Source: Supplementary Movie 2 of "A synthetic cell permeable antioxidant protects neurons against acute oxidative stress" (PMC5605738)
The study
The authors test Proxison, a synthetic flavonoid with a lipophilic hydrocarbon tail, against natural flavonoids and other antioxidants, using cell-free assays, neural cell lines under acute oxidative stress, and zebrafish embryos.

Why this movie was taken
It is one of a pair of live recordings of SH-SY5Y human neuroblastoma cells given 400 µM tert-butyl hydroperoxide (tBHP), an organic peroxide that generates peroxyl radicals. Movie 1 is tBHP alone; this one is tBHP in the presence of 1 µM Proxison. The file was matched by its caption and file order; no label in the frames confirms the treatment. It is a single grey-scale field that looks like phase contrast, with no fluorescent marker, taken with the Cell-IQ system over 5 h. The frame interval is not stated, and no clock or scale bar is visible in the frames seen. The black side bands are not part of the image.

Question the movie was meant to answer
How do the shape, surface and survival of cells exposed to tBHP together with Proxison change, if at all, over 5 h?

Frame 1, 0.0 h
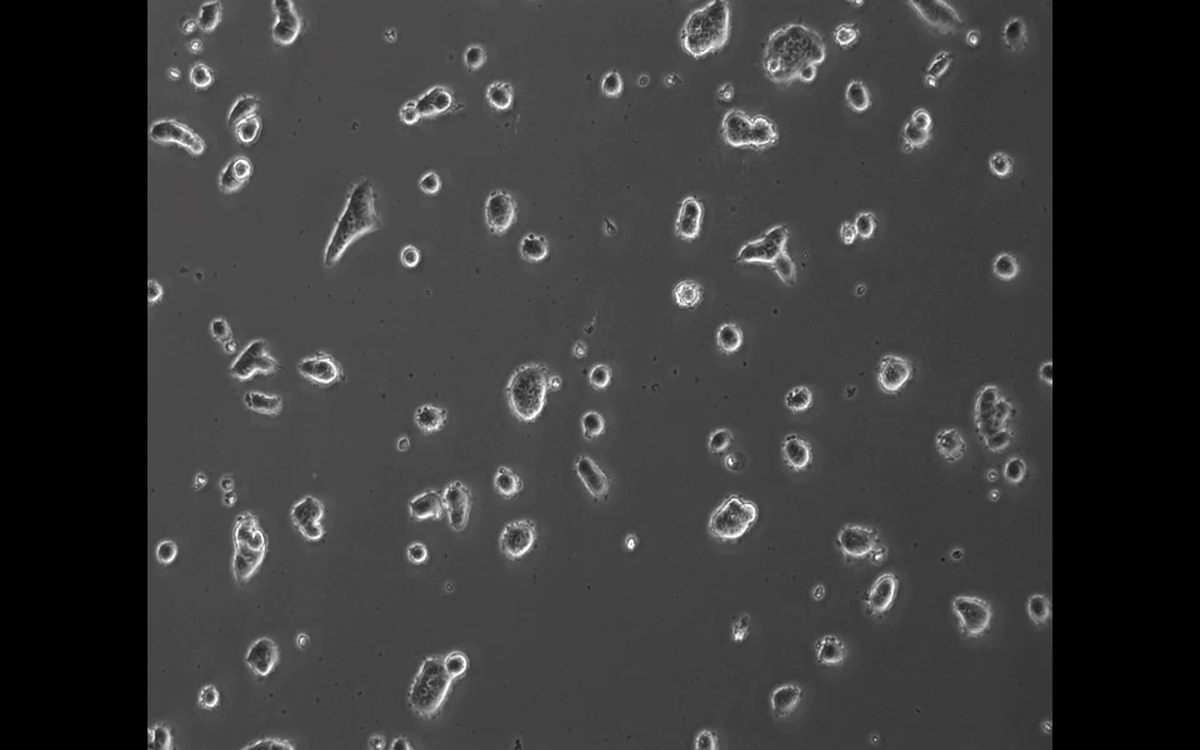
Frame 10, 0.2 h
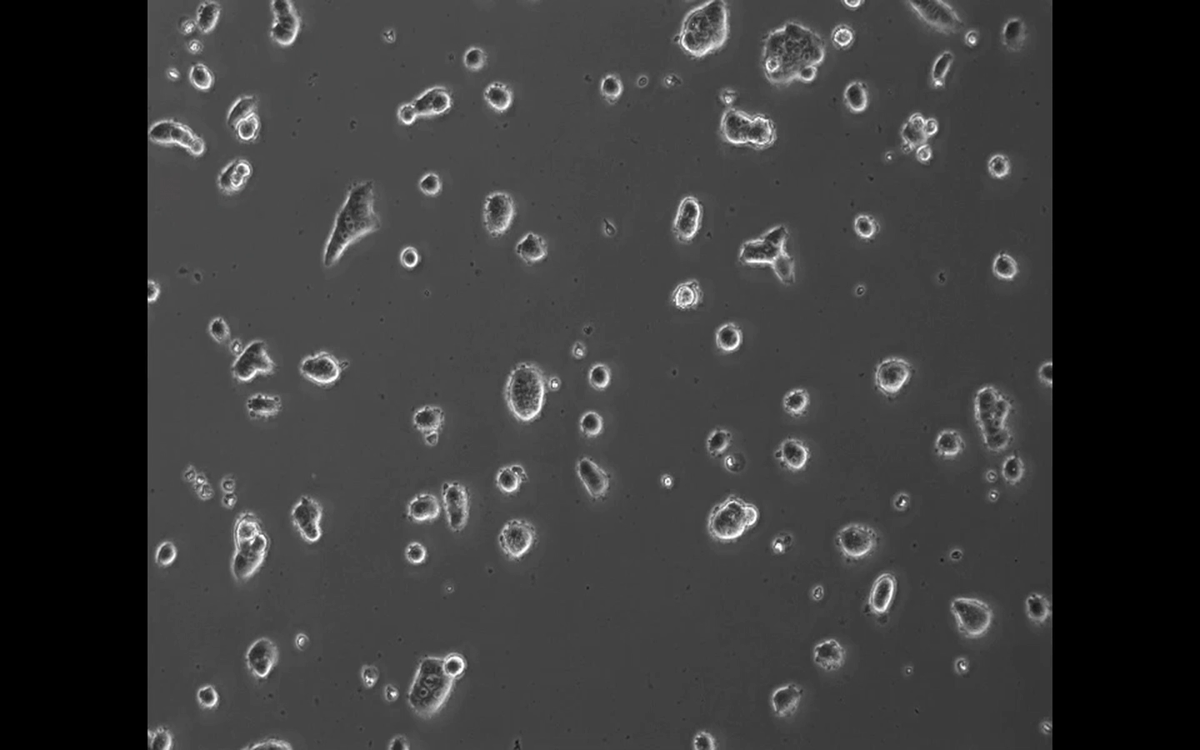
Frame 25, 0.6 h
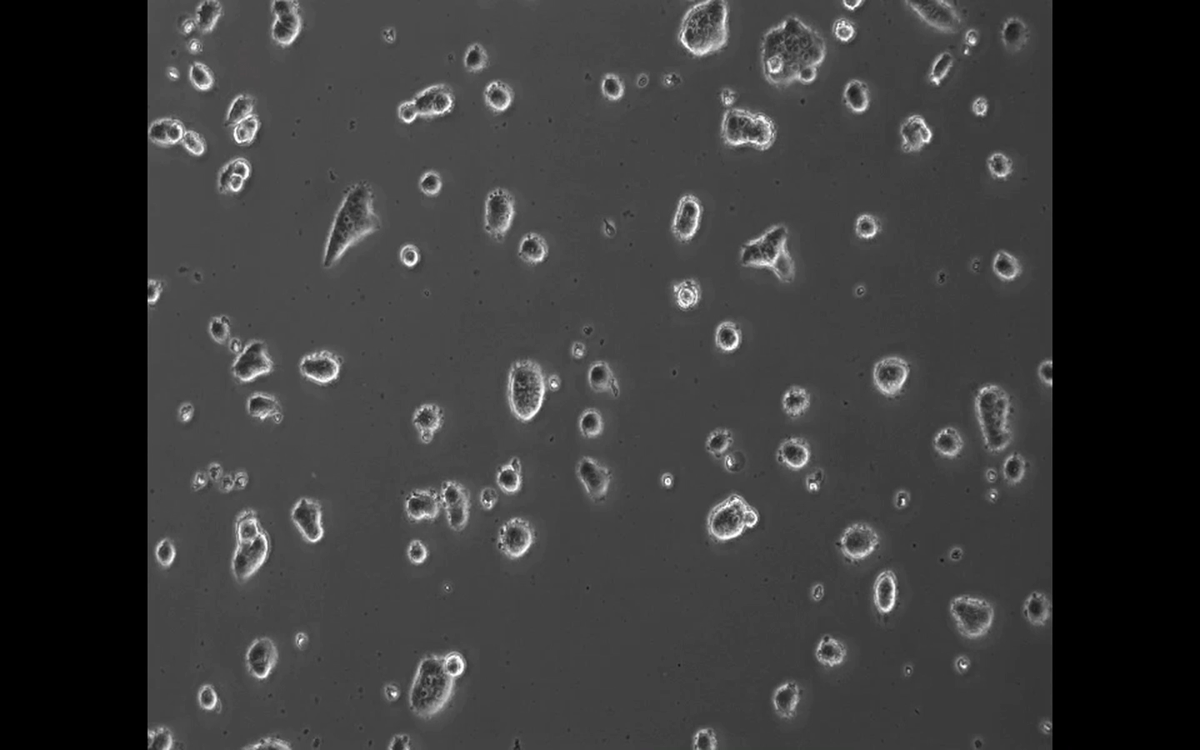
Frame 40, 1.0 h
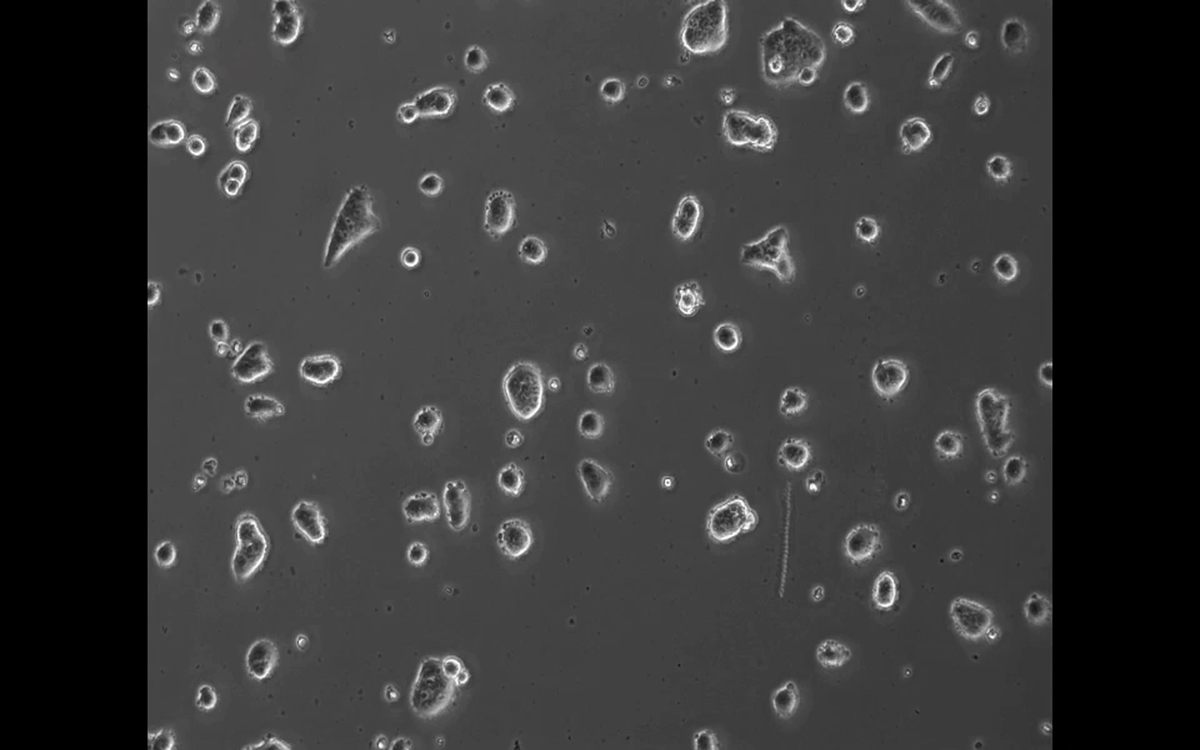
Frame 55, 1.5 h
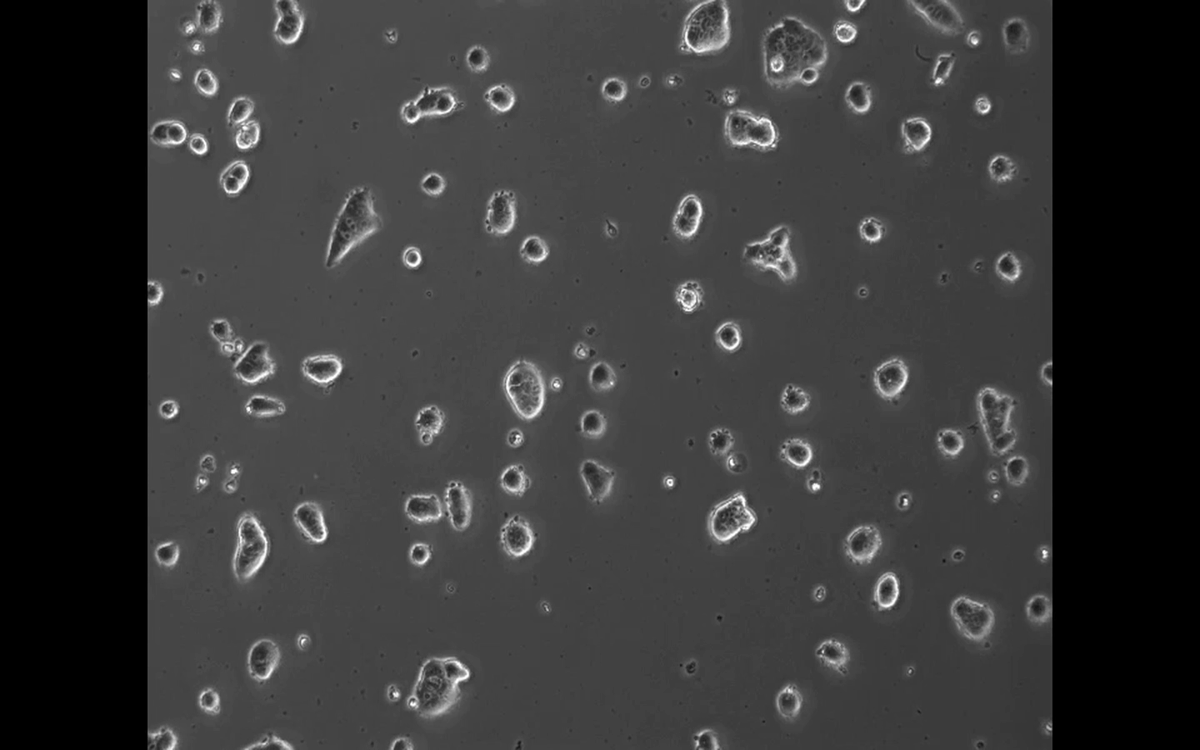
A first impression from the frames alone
One bright ring on an oval cell becomes a figure-eight of two rings, then disappears into a smooth oval. Seen: at 0 h an oval body carries one round bright-rimmed body at its end. By 0.2 h there are two smaller touching rings, they change position until about 1.1 h, and by 1.9 h only a smooth oval outline is left. Inference: the order resembles the central oval's (round, paired, merged), so this could be a second division beside or on a neighbour. Because the rings lie inside the oval's outline, a cell-in-cell event or uptake of a dying neighbour is also possible. Two such sequences in one sparse field make a single odd bleb less likely as the common cause.

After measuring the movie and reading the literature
A rounded cell probably divides against its neighbour
In one small clump of cells given a toxic peroxide plus a protective antioxidant, a single rounded cell becomes two similar rounded bodies that flatten back into the clump, most likely an ordinary cell division.

What cannot be tested comes first: there is no nuclear label, no depth information and no fast sampling, so cell division can only be inferred here.

The observation itself is real, in one clump. A bright, round body against a greyer oval neighbour becomes a figure-eight one image later; its lobes become near-equal rings, then two larger dark chambers with a fading septum, and finally one common outline. Fitted radii are 8.0 px for the first ring and 7.0 and 7.0 px for the pair at image 3. The septum falls from 210 to 77 grey levels between images 3 and 7, while clump area is flat over images 1-5. Drift and focus do not explain it. The 188 frames contain only 13 pictures, about 25 min apart if 5 h is evenly sampled.

Ordinary mitosis beside a neighbour, followed by respreading, is the best explanation, at about 72%. The bright halo and a duration near an hour fit published phase-contrast work, and a persistent strip beside the two chambers gives the three bodies expected. Two measurements go against a simple split: the lobes, treated as spheres, sum to 1.33-2.35 times the mother's volume, and the upper lobe hardly moves. Flattening could explain the first, but rearrangement of existing cells remains the main rival. Uptake fits poorly, because the bodies enlarge, darken and join the outer edge.

A ring detector run on the first image of both movies flagged this cell and the top-right cell; 2 of 24 displayed detections in this movie go ring-to-pair-to-merged, and clearly 0 of 24 in the tBHP-only movie. The central oval shows a later pair that merges. These counts do not separate the treatments. Rings that stay single are common in both movies, so I withdraw any claim that tBHP stalls rounded cells or that Proxison rescues division.

The paper calls the cells mildly blebbing, healthy and alive; the passages read, Fig. 2 and Supplementary Fig. 2 do not mention division. Rounding out, dividing and returning is known from MDCK cells, and SH-SY5Y doubling times predict about 4-10 divisions among 75 cells in 5 h. This is probably a routine division in an unreported setting. A nuclear-labelled time-lapse at 3-5 min with untreated, tBHP and tBHP-plus-Proxison wells, scoring every rounded cell, would settle it.

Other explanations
1. Neighbour rounding up, or two existing cells rearranging (about 0.16). For: upper lobe stays in place (241.6,168 to 242.9,169), second lobe appears over the neighbour, summed volume exceeds the mother. Against: the upper ring shrinks from 8.0 to 6.0 px as the second appears, and grey neighbour is still visible beside both lobes at images 3-4.
2. Cell-in-cell uptake or phagocytosis (about 0.06). For: rings lie inside the common outline. Against: the bodies enlarge, darken and join the outer edge. A ring-inside-cell in Movie 1 at (690,137) looks different: single until blebbing.
3. Surface bleb (about 0.04). Against: tBHP blebs in Movie 1 are dark, pale-rimmed and swell.
4. Floating cells passing or settling (about 0.02). For: loose bodies land elsewhere, e.g. near the top-right cell at image 2. Against: the pair stays and spreads.
5. Focus, drift or splicing: rejected; frame repetition affects timing only.

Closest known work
Nearest: PMC4696517 (passages opened). MDCK cells round up, escape confinement, divide, and both daughters return; called a basic property of epithelial cells. Same: rounding out, division, return. Different: epithelial line, pillars, labelled nuclei, no oxidant. What is left as new: only the setting (SH-SY5Y under tBHP plus Proxison), and only if this is division.
PMC5505699 (passages opened): mitosis-driven entosis, mostly with death of the inner cell; here the bodies spread.
PMC6414815 (passages opened): phase halo brightens as cells round for mitosis; control mitosis averages 51-58 min in MIA PaCa-2 and HeLa.
PMC3521006 (passages opened): neuroblastoma time-lapse with nuclear images, 35-40 min steps, no oxidant.
PMC9326679 (passages opened): SH-SY5Y doubling time.
PMC5605738 (opened): source paper, survival only.

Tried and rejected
My own earlier contrast, that round bodies 'stall' under tBHP alone: withdrawn after a check, because unchanging rings are common in both movies. A Fisher test of 3/3 against 0/2 (P = 0.10) used hand-picked cells and is not used. Frame-by-frame timing: only 13 images exist. Area after image 5: mask merged with neighbours. Lower-lobe fit at image 2: failed. Volume conservation as proof of division: came out against, 1.33-2.35. Focus or drift: rejected. Not counted: column cell (245,130), irregular, two bodies by image 11; bottom ring (450,672), very unequal pair at image 4; body at (195,145), a detachment. The ring detector is loose, and 8 of 32 Movie 2 and 14 of 38 Movie 1 detections were seen only in the field views. Searches for peroxide effects on mitosis in live neuroblastoma cells gave no matching case among the listed hits.

